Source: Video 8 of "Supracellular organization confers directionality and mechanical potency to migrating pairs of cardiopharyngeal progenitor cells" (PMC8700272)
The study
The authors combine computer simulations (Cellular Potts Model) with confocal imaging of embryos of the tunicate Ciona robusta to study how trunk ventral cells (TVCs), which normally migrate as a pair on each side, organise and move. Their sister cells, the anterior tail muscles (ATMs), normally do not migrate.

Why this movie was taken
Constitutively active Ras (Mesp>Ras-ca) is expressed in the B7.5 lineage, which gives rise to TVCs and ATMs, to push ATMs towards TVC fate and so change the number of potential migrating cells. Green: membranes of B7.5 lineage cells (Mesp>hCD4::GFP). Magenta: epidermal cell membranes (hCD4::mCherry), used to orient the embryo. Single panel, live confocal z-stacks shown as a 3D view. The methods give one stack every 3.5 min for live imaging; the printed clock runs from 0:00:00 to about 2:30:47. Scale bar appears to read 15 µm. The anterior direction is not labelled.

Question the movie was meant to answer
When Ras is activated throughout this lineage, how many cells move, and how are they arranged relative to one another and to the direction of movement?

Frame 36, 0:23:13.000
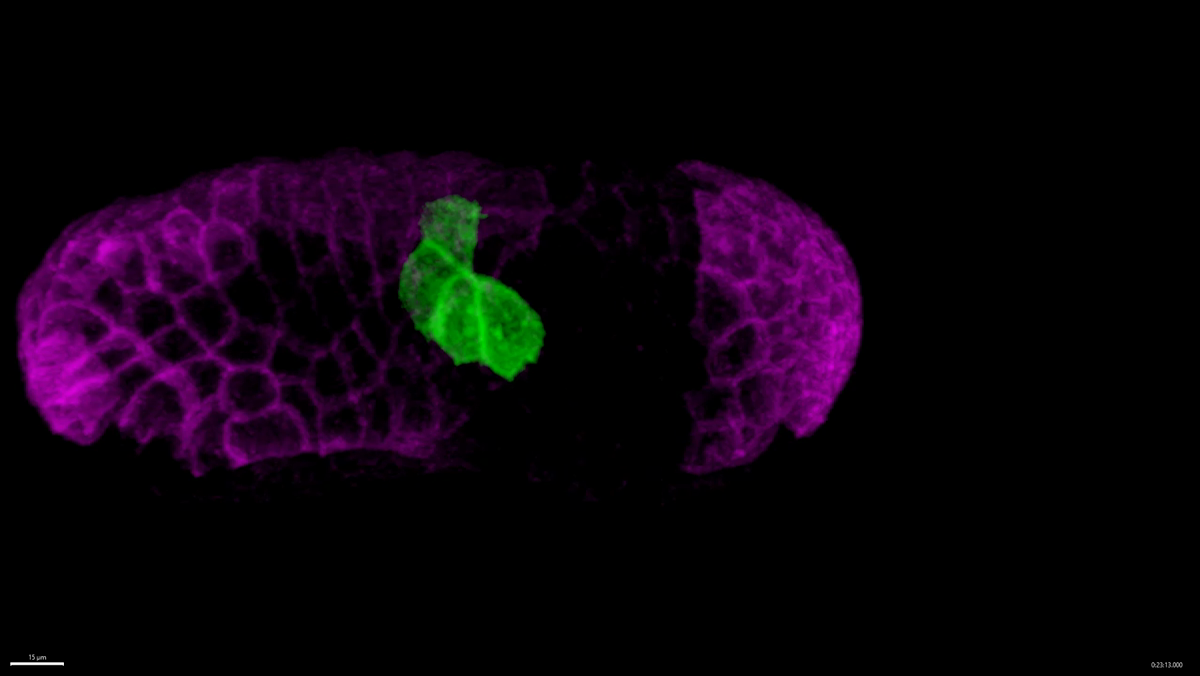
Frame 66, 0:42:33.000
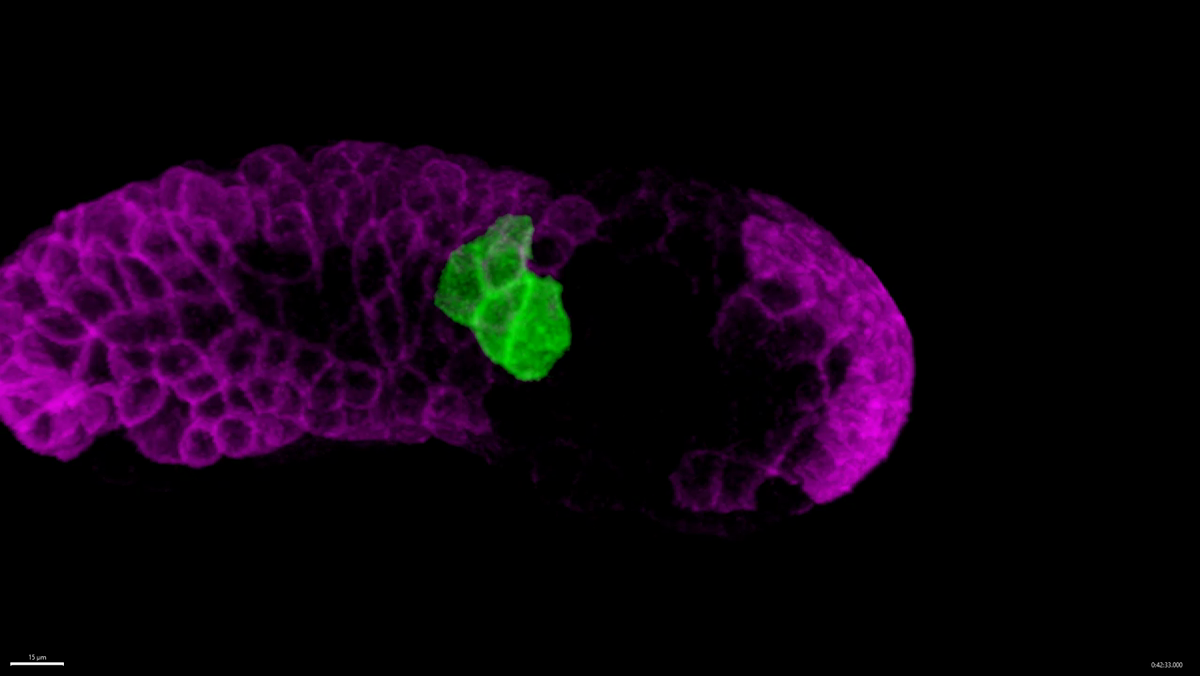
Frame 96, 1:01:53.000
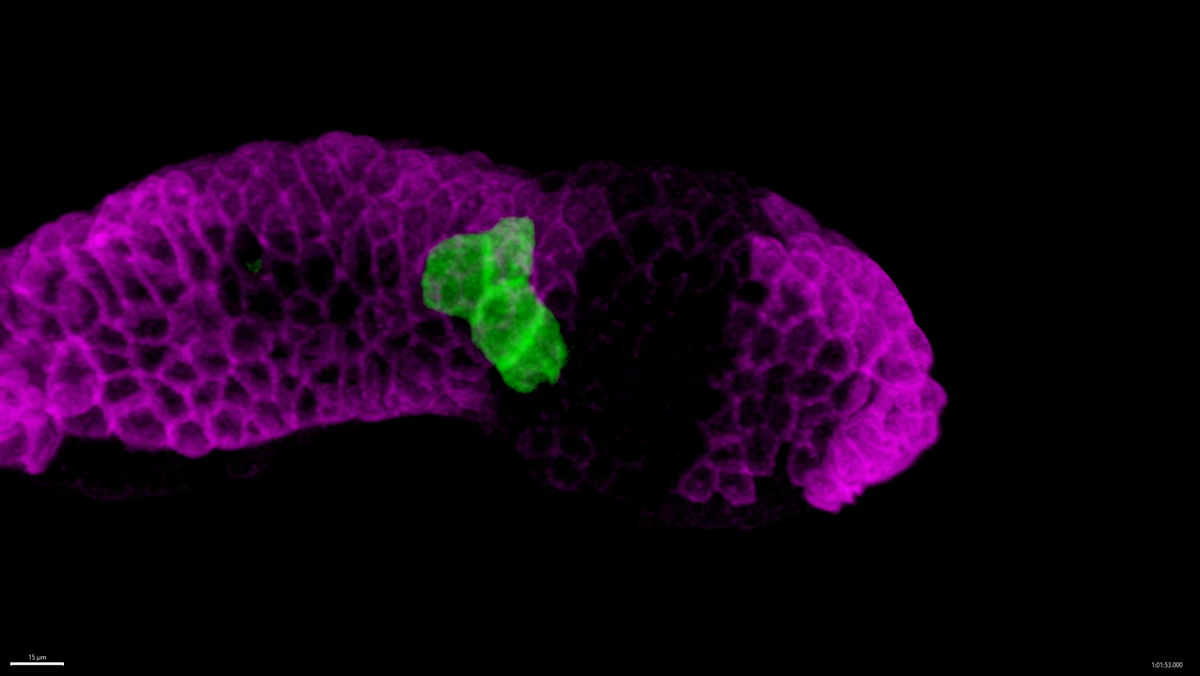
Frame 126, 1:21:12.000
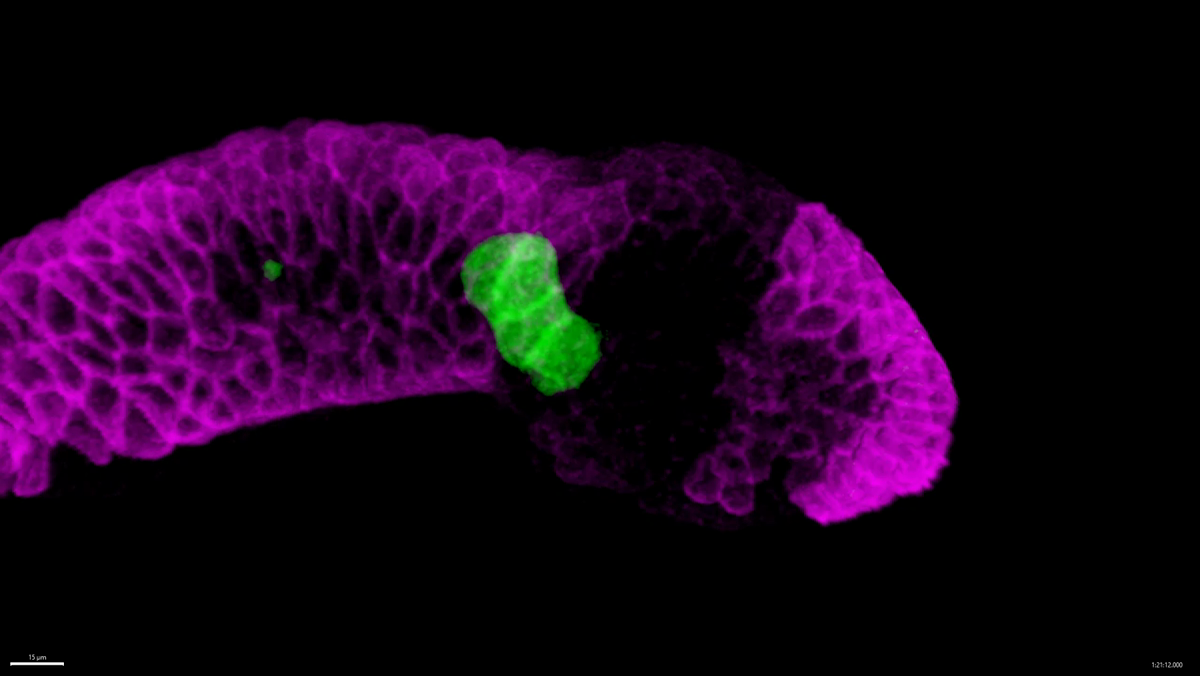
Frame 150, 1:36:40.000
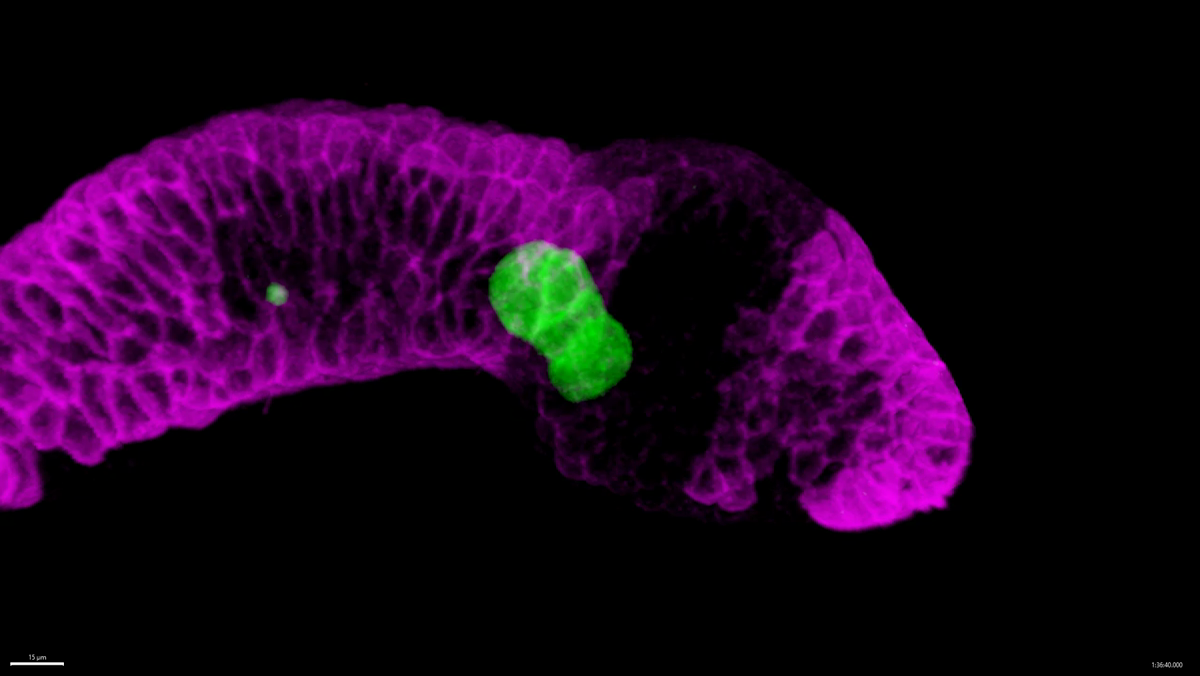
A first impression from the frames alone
The four sisters go from a bent file to two abreast and back to a single row, now lying steeply across the direction of travel. Seen: the sisters start nearly end to end. Between about frames 47 and 96 the arm-tip cell gains contact with the cell behind the outer cell, and its former neighbour is displaced tailward, giving two abreast at the rear. By frames 174-198 the bright interfaces form a stack of roughly parallel bands. That stack lies obliquely, then more nearly crosswise, to the trunk, so several cells have a free forward edge. Established: a normal pair travels as leader and trailer along its path. Inference: with four Ras-activated sisters, adhesion and tension may still favour a linear chain, while its alignment with the direction of travel is lost. Single-file packing and front-rear polarity would then be separable properties. Rotation in depth could imitate the second rearrangement.

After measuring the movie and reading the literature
Four heart-precursor cells rearrange into one slanted row
In one sea-squirt embryo four sister cells swap neighbours and form a single row; its steep tilt is about half due to the embryo bending and is no steeper than one normal pair, while a late mismatch with its path cannot be settled from a flat view.

What could not be tested comes first. Whether this row has truly turned away from its path needs z-stacks and more embryos; whether linearity and polarity are separable needs perturbation of four-cell groups. Neither is available, and the one control pair does not settle it.

Seen in one embryo, four cells: the sisters begin as a bent file. Over about frames 40-96 the arm-tip cell gains contact with the inner cell while its former neighbour loses most of its contact and sits tailward, giving two abreast at the rear. Linearity falls from 0.90 to 0.64, then reaches 0.95-0.99 by frames 169-228. The exchange is not perfectly smooth: the shrinking contact measures wider again around frames 133-150. In Video 7, the other Ras embryo, four nuclei resolve from a cluster into a line, so the row is not merely a membrane overlap there.

The steep stack is partly the embryo turning. From tp27 to tp34 the row turns 33 degrees and the trunk 18. Trunk-corrected, the row lies 36-43 degrees from the starting trunk axis in the reader's window: oblique, not crosswise. One control pair lies 35-61 degrees from a rough trunk axis, against 31-51 for the Ras row. Tilt alone is therefore not lost alignment.

Movement relative to the row is mixed. Over about frames 133-174 the cluster moves along its own axis (cos 0.97, or 0.92 with a nearby reference). Afterwards it does not: 0.54-0.65, then about zero or below, in both references, as the rear catches up with the front. This counts against a simple ordinary reading. But projected area falls by over a third, and the control pair itself scores 0.99, 0.60 and 0.31 in successive segments in its trunk frame, with small moves. Video 7 stays aligned (centroid cos 0.97-0.99). So: 1 of 2 Ras movies shows late misalignment in projection, cause unknown.

The paper reports the single file, cites these two movies, starts its simulations from a cluster, and plots a non-aligned class of four-cell groups. Its Fig 3A shows normal leader and trailer flanking the muscle sisters before meeting; by inference the arm-tip cell's advance is that meeting with the muscle sisters brought along. The nearest other paper opened, PMC6320373, shows pairs losing stable order when adhesion is disturbed.

What remains is cell order: the inner cell follows the leader in Video 8, the arm-tip cell in Video 7. With two embryos, inferred identities and one nucleus hidden early, this is a lead only.

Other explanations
1. Real loss of alignment with the chain kept (first reader): about 30% for the late phase of this one embryo. For: cos 0.54-0.65 then about 0 in two reference frames; the paper scores some four-cell groups as not aligned. Against: cos 0.92-0.97 just before; 1 of 1 other Ras-ca movie aligned; the control is equally noisy by segment; area shrinks. It would not show that linearity and polarity are separable: no perturbation tests this.
2. Rear pair still abreast, only seen edge-on (depth rotation): about 20%. For: area loss; 2-3 contact re-widens at tp22-24; no z-data. Against: 2-3 contact is low from tp28 on; Video 7 resolves four nuclei in one line.
3. Embryo bending alone makes the steep stack: about 10%. It explains 18 of 33 deg (tp27-34) and 34 of 68 (tp24-39), so about half is left.
4. Stall of the leader while rear cells catch up, compressing the row: about 20%. For: front +28 px, rear +55 px. Against: foreshortening gives the same picture.
5. Splice or interpolation artefact: excluded by the even blocks of about 6 frames and smooth change over 40 stacks.
Rivals overlap, so these do not sum to one.

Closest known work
PMC8700272 (source; opened in passages and figures) is the nearest: same four-cell file, cluster-to-line change and a plotted non-aligned class. Left over: the order of sisters in the file.
PMC6320373 (opened in passages): Ddr-dn TVC pairs show variable leader/trailer positions and sometimes tumble (15%); two cells and adhesion, not four Ras cells.
PMC5809146 (not opened; abstract opening only): FGF patterning of this lineage.
Christiaen 2008, Davidson 2006 and Gline 2015 are cited by the source and were not read.

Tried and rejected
TV-L1 flow for trunk rotation crashed and gave smaller rotations than landmarks; replaced by patch matching with RANSAC (inliers 0.53-0.94), checked on hand landmarks and by a second, local reference. First segmentation gave no output. The second was left out of contact and centroid measures at visibly bad stacks (tp0, 1, 18, 19, 25-27, 31, 33); some kept stacks still have rim errors (tp7-10 for 1-4; tp2 for 2-3 and 2-4). Trunk silhouette PCA was unreliable, so a rough neck-to-centroid direction was used; the Video 7 one came from a broken mask and is not used. Image-frame cos for Videos 7 and 9 was superseded by trunk-frame values. My first statement that the 2-3 contact shrinks steadily is withdrawn.

